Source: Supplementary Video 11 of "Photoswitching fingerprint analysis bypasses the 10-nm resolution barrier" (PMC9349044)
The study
The authors build DNA origami carrying one Cy5 dye, or four Cy5 dyes spaced 18, 9, 6 or 3 nm apart, and compare their fluorescence over time in single-molecule localization microscopy. They also image dye-labelled receptors in cells.

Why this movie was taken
It is one of a set of dSTORM movies covering the different dye spacings. This one shows origami with four Cy5 dyes 3 nm apart, a spacing too small for the dyes to be seen separately. There are no cells: origami are fixed to a coverslip through biotin, in photoswitching buffer containing a thiol (mercaptoethylamine). Single panel, greyscale, wide-field, 640 nm excitation only, about 5 kW per square cm. Bright spots are Cy5 fluorescence. Recorded at 5 ms per frame; the set is described as 10 min movies, but this file has 6000 frames, many of them repeats, so its real time span is unsure. No clock is printed. Scale bar 2 µm. Video 10 has the same caption; how the two differ is not stated.

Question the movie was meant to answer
How does the fluorescence of individual spots behave over time under continuous illumination when the dyes are 3 nm apart?

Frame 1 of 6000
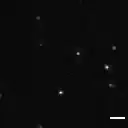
Each origami is a rigid DNA scaffold held to the glass by biotin, carrying four Cy5 dyes 3 nm apart. In thiol buffer, Cy5 is known to cycle between emission and darkness: 640 nm light excites the dye, some excitations cross to the triplet state, and reaction with thiolate leaves a long-lived non-fluorescent form that later recovers spontaneously or with light, until bleaching ends the cycle. At 3 nm, well inside the usual Förster distance for Cy5, an excitation can probably hop between dyes or pass to a dark form that absorbs weakly. Modelling suggests that such a transfer can occasionally return the dark dye to emission (PMC13197066), so the four may not blink independently. The movie tests whether this coupling alters blinking rate, brightness and lifetime of each spot.

At this moment about nine sites are emitting, two of them cut by the field edge, scattered across roughly 17 µm. Each is a diffraction-limited blur about 0.3–0.4 µm wide, so the four dyes merge into one signal. Three sites far outshine the rest, and one dim site has a fainter neighbour, probably a second origami. More dyes on, incomplete labelling or emission for only part of the 5 ms exposure could each explain the range. Origami with all dyes dark would be invisible, so one frame cannot count them or reveal switching.

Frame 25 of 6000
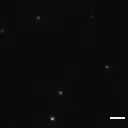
The Cy5 clusters are switching between emission and darkness, and at least one does so reversibly. The brightest origami went dark by frame 11, then relit at the same place at under half its first brightness, so its darkness was not complete bleaching; probably at least one dye left a thiol-induced dark form. The second brightest stayed visible but dimmed progressively to about a third, as if fewer dyes were emitting or excitation was draining into a dark partner, though a partial on-time per exposure would look the same.

Three sites not emitting at the start are now lit, while several others, including the bright central one, have gone dark. One at the bottom edge flared to more than three times its starting brightness before going dark, and one further site on the right lit and went out within the interval. With biotin anchoring, these are different origami switching, not one moving. The faint neighbour outlasted its brighter companion, supporting a separate emitter.

About six sites emit now, against nine before.

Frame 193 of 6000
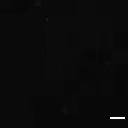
The Cy5 population has moved further into darkness: all six origami lit at the start of the interval are dark or nearly so by its end, and the number of clear emitters falls from about five per frame to none. Thiol-driven shelving, bleaching or both could do this. Complete bleaching of the field is ruled out, because other origami lit along the way. The faint neighbour of the original pair flared near frame 31 to match the brightest early sites and was dark ten frames later. A lower-left one held a steady level from about 61 to 91. One right of centre in the upper half lit only from about 151 to 181.

The right-hand origami was lit at every sampled moment to about frame 91, rising once to its starting brightness. It then almost vanished, relit weakly, went dark, and lit once more near 141 before fading out, so its loss was reversible at first. The brightest one at the bottom dimmed and was gone by about 61.

The single-dye and 18 nm movies of this set show no such loss of emitters over their first 200 frames, so the early collapse is not simply what Cy5 does when illumination begins. It fits other work in which energy transfer to a dark dye both revives it and brings earlier bleaching (PMC13197066), though fluorescence counts alone cannot show the transfer.

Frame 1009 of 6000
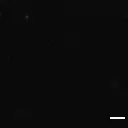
The Cy5 population has settled into sparse, reversible switching: most sampled moments show no clear emitter, nearly all the rest show one, and two at once are rare, against nine sites at the start. The same origami come back. The one right of centre in the upper half that lit late in the previous interval lit in about nine separate episodes between frames 201 and 901, with dark samples between them, always at the same place to within about 0.05 µm. An upper left-centre site shone strongly from about 301 to 331, went dark, and returned near 871. One nearer the upper left has flickered on and off since about 521 and is lit now.

Even the brightest origami of frame 1, dark for hundreds of frames, relit near 451 and 531 at about a quarter of its original brightness at most, and a dim early site to the upper left relit near 531. Their darkness was therefore not bleaching of all four dyes; at least one dye probably returned from the thiol-induced dark form.

No emission reached the level of the brightest early sites; the strongest was about half as bright. This is consistent with fewer dyes on at once or, more speculatively, with excitation lost to dark partners 3 nm away. Repeated frames leave on-times unknown.

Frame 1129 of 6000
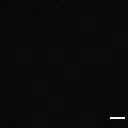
The Cy5 clusters keep switching sparsely, in turn and at known origami, and none is clearly emitting at the end of the interval. As the upper-left origami faded, the right-hand neighbour from the original pair relit strongly near frame 1021, for one sample, at the place where it had flared near frame 31 and at about 40% of that brightness. The lower-left origami that had held a steady level near frames 61 to 91 then glowed weakly around 1051 to 1061. A third, about 2.7 µm away toward the lower-left corner, followed around 1071 to 1081 and faded; this one is a separate emitter.

Returns after nearly a thousand frames show that at least one dye at each of the first two sites was held in a recoverable dark form, most likely the thiol adduct, rather than bleached. The final darkness therefore need not mean bleaching either: when few dyes are on at once, empty moments are expected. The faint patches now are probably compression blocks, and some weak glows that linger where a spot has just gone out are probably residue of the same kind. Weak emission remains compatible with energy draining between close dyes, but does not demonstrate it.

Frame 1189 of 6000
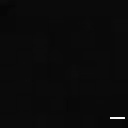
The Cy5 population remains almost entirely dark, with one brief return to emission. A site just left of centre in the lower half was dark at the start, lit near frame 1171, and was essentially gone ten frames later. It lies within about 0.05 µm of the brightest origami of frame 1, which had also relit near frames 451 and 531, so the same cluster has now come back at least four times. At least one dye there has escaped bleaching, most likely by waiting in the thiol-induced dark form, and was then shelved again or bleached. Its on-period fell within fewer than 20 movie frames, nominally under 100 ms, but repeated frames make that conversion unreliable.

This return is less than a fifth as bright as the site was at the start, as if one dye now emits where several did, or was on for only part of the exposure. The remaining origami showed no clear emission, but short blinks between samples could have been missed. A single weak flash fits one dye emitting, with or without energy loss to dark partners 3 nm away, so it does not settle whether the dyes are coupled.

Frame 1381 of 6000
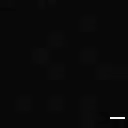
No origami is detectably emitting at either end of this interval, so the Cy5 population remains almost wholly dark. Between them one weak, tight spot appeared on the right near frame 1241 and was absent ten frames before and after. It lies about 0.8 µm from the long-lived right-hand origami, too far to be that one. It is fainter and narrower than a clean diffraction-limited blur, so it is at best a dye on for a small part of one exposure, distorted by compression. The faint square patches at the end sit on a regular grid, as compression blocks would, and should not be counted as weak emitters.

Some dyes are probably held in the thiol-induced dark form and others permanently bleached, but darkness looks the same in both cases. With few functional dyes left, each emitting only a small fraction of the time, an empty field is expected at many moments. Blinks shorter than the sampling could also have been missed, so this is not evidence of continuous darkness.

The interval therefore adds nothing for or against energy transfer between dyes 3 nm apart.

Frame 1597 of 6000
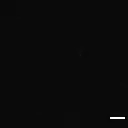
One Cy5 cluster has just blinked on clearly in an otherwise dark field. The lower-left origami lit near frame 1591 as a compact spot about 0.35 µm wide, and was dark ten frames before and ten after. It had emitted around frames 61 to 91, and again weakly near 1061, at the same place. Its new brightness is almost the same as its steady level then. A recurring level is what one dye switching fully on would probably give, and it shows that emission at this site has not grown weaker as darkness accumulated around it. The dye most likely returned from the thiol-induced dark form.

The trace left at the end of the interval, just above and right of centre, is different: irregular, barely above background and tighter than a real blur. It lies roughly 0.4 µm from the bright central emitter of frame 1, so it could be a very brief recovery there, but compression noise alone is possible.

The regular grid of patches has vanished, which supports reading it as compression rather than weak emitters. One full-strength blink and one doubtful trace say little about coupling at 3 nm.

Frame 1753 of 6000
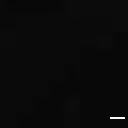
The Cy5 population stays almost wholly dark and ends with no detectable emitter, but two weak traces appeared along the way. The trace above and right of centre vanished first. One near the right edge then kept the same crescent shape and almost the same intensity from about frame 1621 to 1711, as a compressed afterimage of a blink would, so it should not be read as a long on-state. It lies about 0.25 µm from an origami that lit near frame 691, so a brief recovery there is plausible. A second, near the midline in the lower half, is only a few grey levels above background and changes shape as the surrounding blocks do. It lies about half a micrometre from the brightest origami of frame 1, too far and too irregular to assign to it.

If the first is real, at least one dye still returned from the thiol-induced dark form. Both traces disappear together when the compression refreshes, not necessarily because dyes switched off, so neither on-times nor bleaching can be read here. Signals this weak do not test energy transfer between dyes at 3 nm.

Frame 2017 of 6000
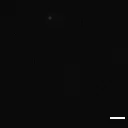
Three Cy5 clusters have returned to emission in turn, so the darkness of recent intervals was not complete bleaching across the field. An origami in the upper middle lit near frame 1881, where it had lit near 161 and 181. The long-lived right-hand origami, one of the two brightest in frame 1, relit weakly near 2001 after almost two thousand frames. An upper left-centre origami was still dark then, but was lit by 2011 and is lit now as a compact, round spot about 0.35 µm wide, as a diffraction-limited emitter should be.

That last origami is the one that shone from about 301 to 331 and returned near 871; its position matches within about 0.05 µm, so this is a repeat blink rather than a neighbour. Recovery from the thiol-induced dark form is the likeliest cause at all three sites, and it means that at least one dye at each has survived long illumination.

Everything else is dark; the scattered dark specks are probably compression residue. The current spot has under a third of its own peak brightness near frame 311, which fits fewer dyes emitting, emission for part of the exposure, or energy loss to dark neighbours 3 nm away. One spot cannot separate these.

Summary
Each origami holds four Cy5 dyes 3 nm apart, seen as one diffraction-limited spot. Under 640 nm light in thiol buffer, Cy5 is known to alternate between emission and a long-lived dark form until it bleaches; dyes this close can probably also exchange energy. Times are frame numbers, because repeats make the 5 ms conversion unreliable, and every tenth frame was sampled.

About nine sites emitted at frame 1 and about six at frame 25, where the brightest origami had gone dark and relit. Clear emitters averaged about five per frame in the first 50 frames and one or fewer by 150 to 200, although other origami lit on the way. After that, switching was sparse: mostly no emitter, often one, rarely two. The same origami returned repeatedly. One right of centre lit in about nine separate episodes between 201 and 901. Clear single blinks followed at 1021, 1171, 1591, 1881, 2001 and 2011, nearly all at sites seen before; some weaker traces were compression residue. Occasional blinks continue to frame 5861, where the brightest origami of frame 1 relights yet again. Shelving explains these returns; bleaching probably explains much of the lasting decline.

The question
The movie answers largely. Spots at 3 nm emit strongly and often at first, fade within roughly the first 200 frames, then blink rarely and more dimly at fixed places. About 60% of clear detections fall in the first 500 of 6000 frames. In Video 10, the other 3 nm movie, the share is about half; at 6 nm it is about 23%, and at 9 nm, 18 nm and with single dyes about 10%, what a steady rate gives. So the early burst and collapse go with close spacing, not with the start of illumination alone. There are only one or two fields per spacing, and contrast and compression differ between movies, so the trend is firmer than the exact shares. On-times and bleaching cannot be measured here, and fluorescence over time does not by itself show energy transfer.

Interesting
First, the front-loaded emission. Other work attributes it to energy transfer from an excited Cy5 to a dark neighbour, which occasionally returns that neighbour to emission, so that the dyes spend their excitation cycles early and bleach sooner (PMC13197066). Confidence in the trend is high, in the cause moderate. Fluorescence lifetime on each spot would test it: transfer should shorten the lifetime early, and recovery toward the single-dye value as dyes bleach would support it.

Second, survivors last. The brightest origami of frame 1 relit at least eight times between frames 21 and 5861, at the same position within about 0.1 µm, never above about 40% of its first brightness. Perhaps one or two dyes outlive the rest, and with fewer close partners blink like a single dye. Confidence is high for the returns, low for the number of dyes. Uncompressed traces with counted bleaching steps would decide.

Third, the lower-left origami came back at nearly one brightness around frames 61 to 91, 1591 and 3711, which suggests a single emitting dye at a fixed level rather than varying quenching. Confidence is moderate. Comparing photons per frame with the single-dye origami at matched exposure would test this.

